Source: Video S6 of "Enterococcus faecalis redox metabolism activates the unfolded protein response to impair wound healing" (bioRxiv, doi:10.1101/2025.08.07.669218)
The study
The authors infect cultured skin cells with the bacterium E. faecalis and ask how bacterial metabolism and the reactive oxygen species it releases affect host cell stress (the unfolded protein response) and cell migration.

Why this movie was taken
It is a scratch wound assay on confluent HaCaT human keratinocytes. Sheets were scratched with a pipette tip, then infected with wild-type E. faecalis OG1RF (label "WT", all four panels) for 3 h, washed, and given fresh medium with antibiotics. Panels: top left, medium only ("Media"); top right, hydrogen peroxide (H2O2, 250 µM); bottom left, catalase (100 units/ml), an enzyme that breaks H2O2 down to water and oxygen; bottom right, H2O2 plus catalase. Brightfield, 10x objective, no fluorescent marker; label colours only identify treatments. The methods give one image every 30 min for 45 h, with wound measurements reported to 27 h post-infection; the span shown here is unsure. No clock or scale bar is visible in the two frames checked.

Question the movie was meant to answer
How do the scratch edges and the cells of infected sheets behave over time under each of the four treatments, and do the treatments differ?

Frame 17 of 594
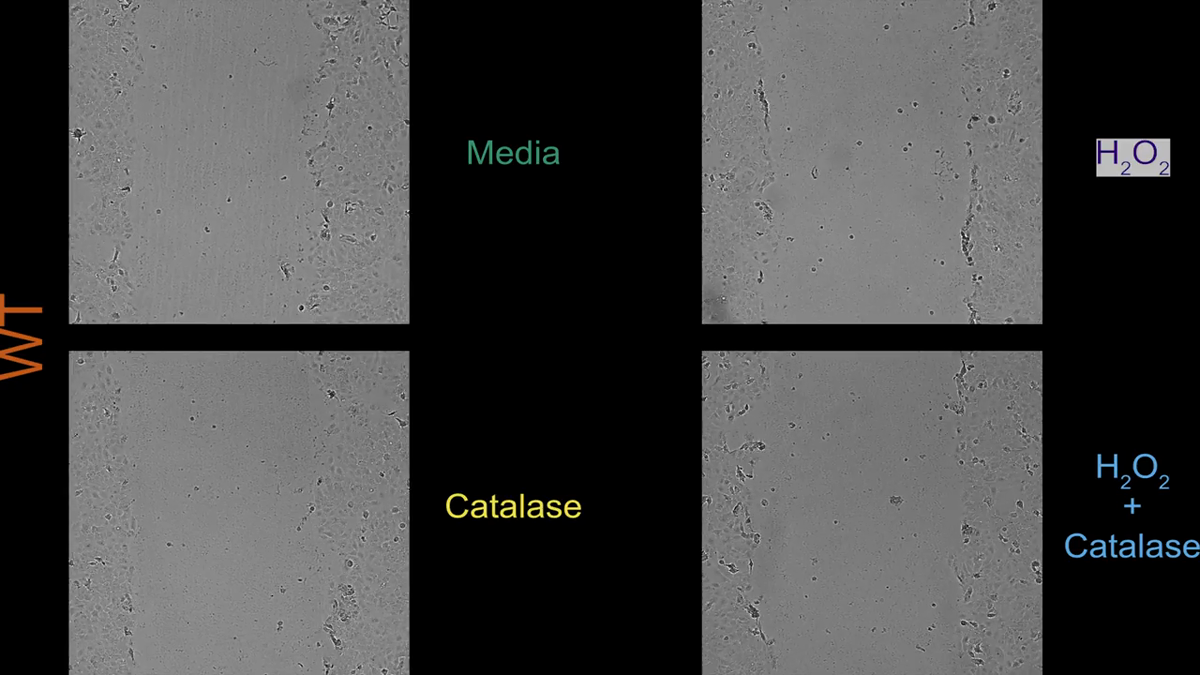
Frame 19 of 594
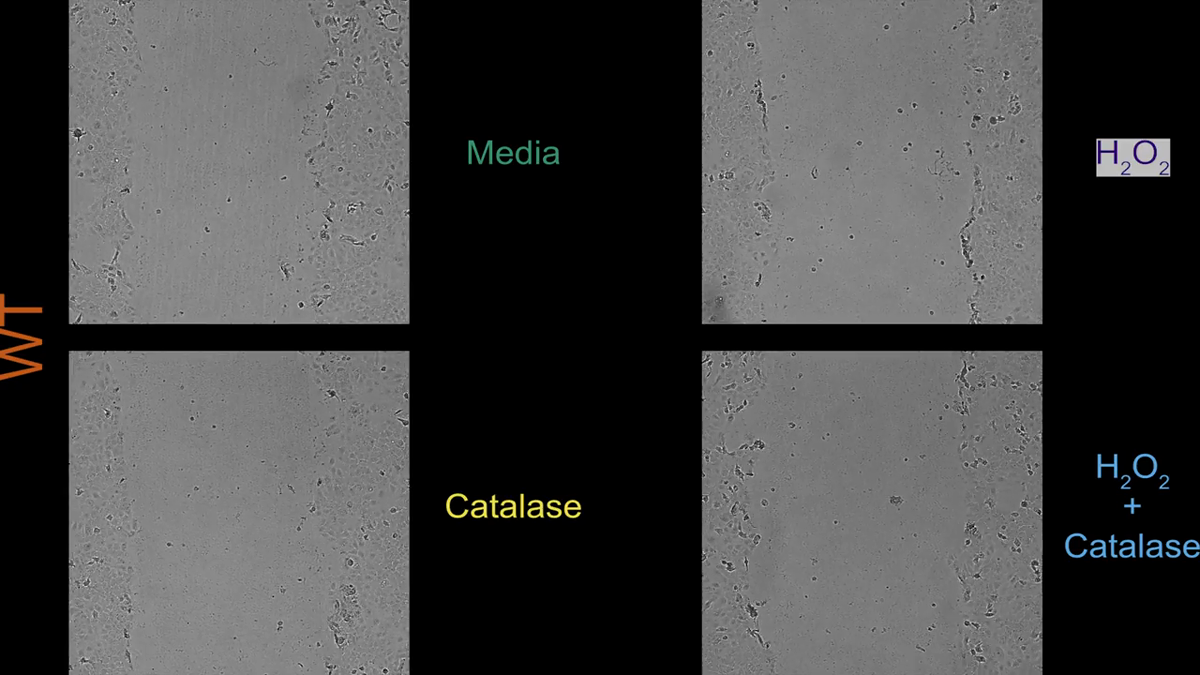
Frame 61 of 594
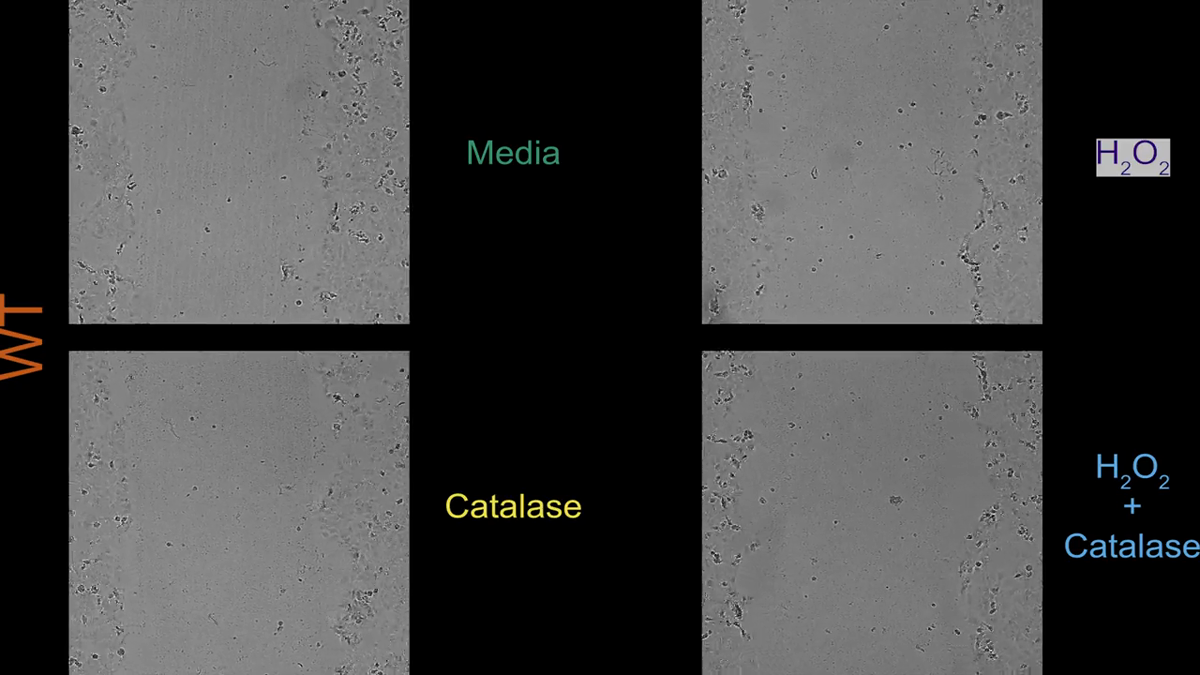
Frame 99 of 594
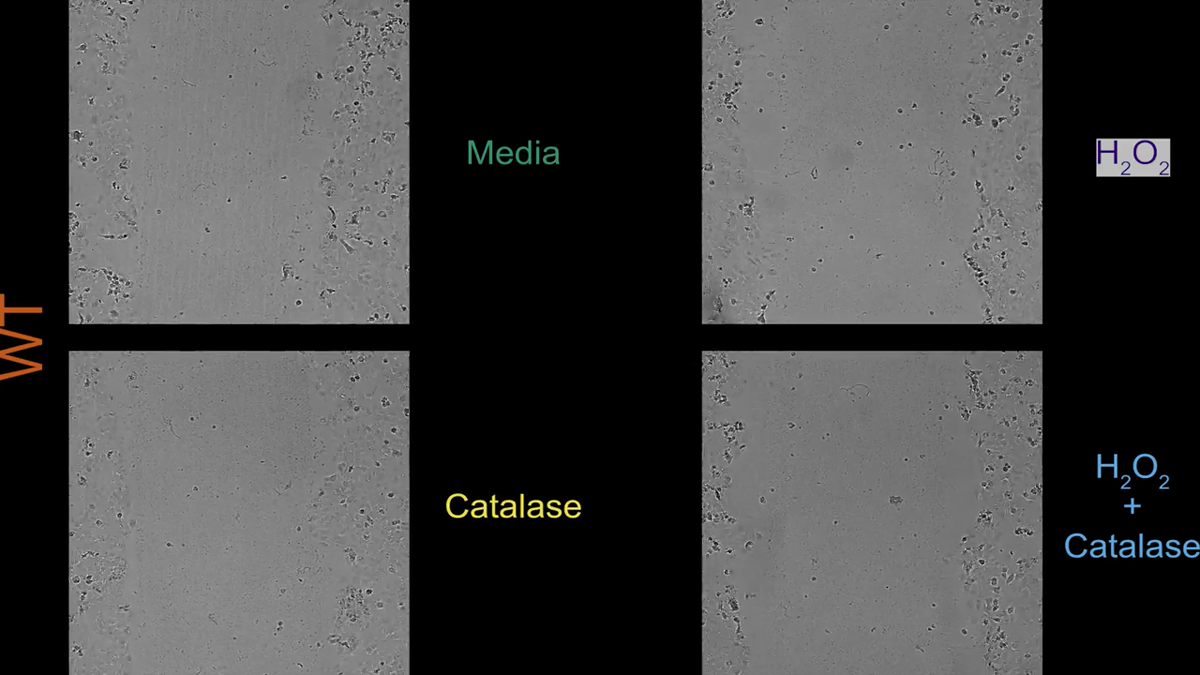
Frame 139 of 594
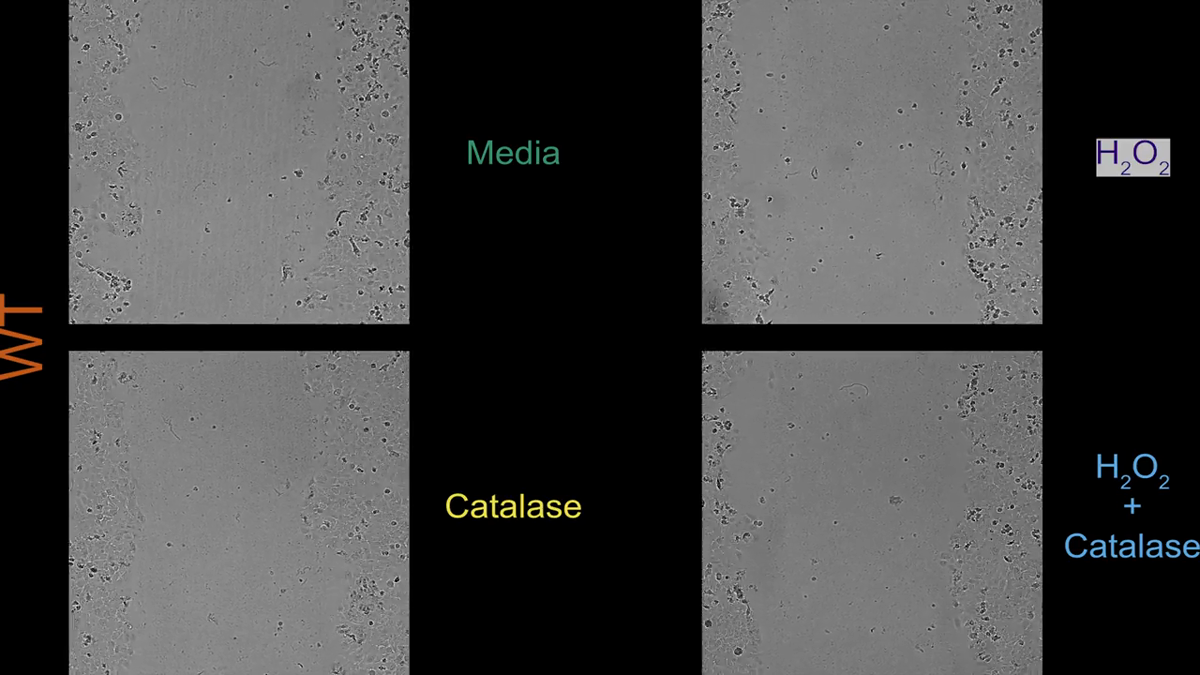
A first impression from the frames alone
Infected sheets lose ground for hours before any closure, even with catalase. Seen: margins withdraw and leave smooth strips beside the speckled floor of the original scratch, while fixed debris in the gap stays put, so this is not stage drift. My notes say uninfected sheets in Video S5 barely widen. Established: elastic recoil of a cut epithelium usually finishes in minutes. Inference: hours of retreat suggest progressive loss of substrate adhesion or sustained contraction after infection. Because it also occurs with H2O2 plus catalase, removing peroxide after infection does not prevent it. The background speaks of slower migration, not active retreat.

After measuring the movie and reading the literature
Infected skin-cell sheets pull back before closing
After E. faecalis infection, the gap in scratched skin-cell sheets widened for about 8 to 12 hours before closing in all four wells of this movie, including the two given catalase; the paper already plots this dip, though the passages read do not discuss it for catalase.

A scratched keratinocyte sheet normally begins to advance within hours. In Video S6 the infected sheets first lose ground. At the stated 30-minute interval, the gap widens until about 11 to 15 hours post-infection in all four wells: by 20% in medium, 23% with H2O2, 9% with catalase and 29% with H2O2 plus catalase. Across the movies, 6 of 6 WT-infected wells without IRE1 inhibitor widen by 9% or more, against 1 of 7 uninfected wells. That exception matters: uninfected cells given H2O2 also widen by 9%, as much as the infected catalase well. The widening is not stage drift; 48 of 49 tracked debris spots on the S6 floor stay put.

Does the sheet itself move? The test came out mixed. With H2O2 plus catalase, 55 of 61 tracked spots near the margins moved outward between 6 and 10 hours, and on the left of catalase 19 of 28 did. On the other five of eight sides the median shift was 0 to 2 pixels, and 94 of 332 spots were lost. Overall 132 of 238 tracked spots moved outward and 22 inward; uninfected sheets were balanced, 54 against 56, though one uninfected H2O2 side moved outward. Block matching disagrees on the left of H2O2. So coherent retreat is shown in one well and on one side of another; elsewhere shrinkage or cell loss could explain the wider gap.

The cause is untested. Weakened attachment with shrinkage and sheet tension is the best guess, about even odds. Nothing here separates adhesion loss from contraction. Nor is it established that removing peroxide after infection fails to prevent retreat: catalase roughly halves the plotted dip, and the Methods read do not say when it was added.

The paper has the observation. Its text reports edge retraction by 6 hours. Fig 4L plots negative closure in all four WT arms with three replicates, and Fig S4C shows the catalase gap wider at 9 than at 3 hours. The text passages read say only that catalase wells are without retraction at 27 hours. Two plotted details also pass without comment there: Delta-EET dips on average, although only 1 of 3 Delta-EET wells widens clearly here, and IRE1 inhibitor shrinks the WT dip.

Hours-long retraction of infected HaCaT scratch wounds is already known for group A Streptococcus with plasminogen. The result is real, already plotted, and of low novelty.

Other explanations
1. Edge cells shrink, round or detach, and the sheet behind does not move (about 30%). For: 84 of 238 spots still and 94 lost; many dark rounded cells; raised WT cytotoxicity at 24 hpi. Against: H2O2+catalase movement; 191 spots also lost in uninfected S5, so loss is partly a tracking limit; no raised cytotoxicity at 3 hpi; WT + IRE1 inhibitor has many dark cells but +2% widening. The interval that matters, 4-15 hpi, was not assayed for death.
2. Elastic recoil or wash/handling (about 10%). For: some uninfected sides also move outward. Against: the cut is at least 3 h old and widening lasts 8-12 h more; 6 of 7 uninfected wells widen by 4% or less.
3. Peroxide damage done during the 3-h infection and played out later: an upstream cause compatible with either mechanism. For: catalase halves the plotted dip; uninfected H2O2 dips (+9% width; Fig 4K about -8%). Against: Delta-EET dips about -10% in Fig 3E, +29% width in S3; but S4 Delta-EET shows none.
4. Drift, focus or segmentation artefact for the widening as a whole (less than 5%): floor still, and the authors' own curves agree.

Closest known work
Nearest is the source itself: PMC12810646, published version (opened at passages, results and discussion), same retraction text; adds that other host pathways besides H2O2-mediated UPR induction influence migration.
Nearest independent: PMC8230121 (opened): HaCaT scratch wounds retract over 10 h with group A Streptococcus plus human plasminogen, with integrin beta1 loss and no significant cytotoxicity difference. Same cells, assay and timescale; differs in species, plasminogen requirement, and no catalase arm or recovery.
PMC7755767 (opened at passages): P. gingivalis gingipains detach cells and inhibit closure; not edge retreat in the passages read.
PMC5549984 (abstract only): medium from macrophages with GelE/SprE E. faecalis sheds epithelial cells.
Left as new: only spot tracking showing outward sheet movement in one well (both sides) and one side of another.

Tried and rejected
Segmentation 1: debris bridged gaps and fingers followed dark cells; it gave larger catalase and H2O2 widening than a check. Segmentation 2: 0% everywhere, including wells that visibly close; widths discarded, drift kept, though drift fits are poor in several uninfected and S2/S4 panels. Segmentation 3: passes the closure check; wrong after full closure (S1 uninfected after 21 hpi); S1 starting width is uncertain (133 versus 176 px in a check, where the starting contour leaked at the right edge, so a check shows no net S1 widening). Stage drift rejected. My earlier wording that sheets move outward generally was too wide: spot tracking supports it on 3 of 8 sides. S1/S3 and S2/S4 WT wells counted once because debris and curves match and the legend says data are replicated; the pixel test was inconclusive.

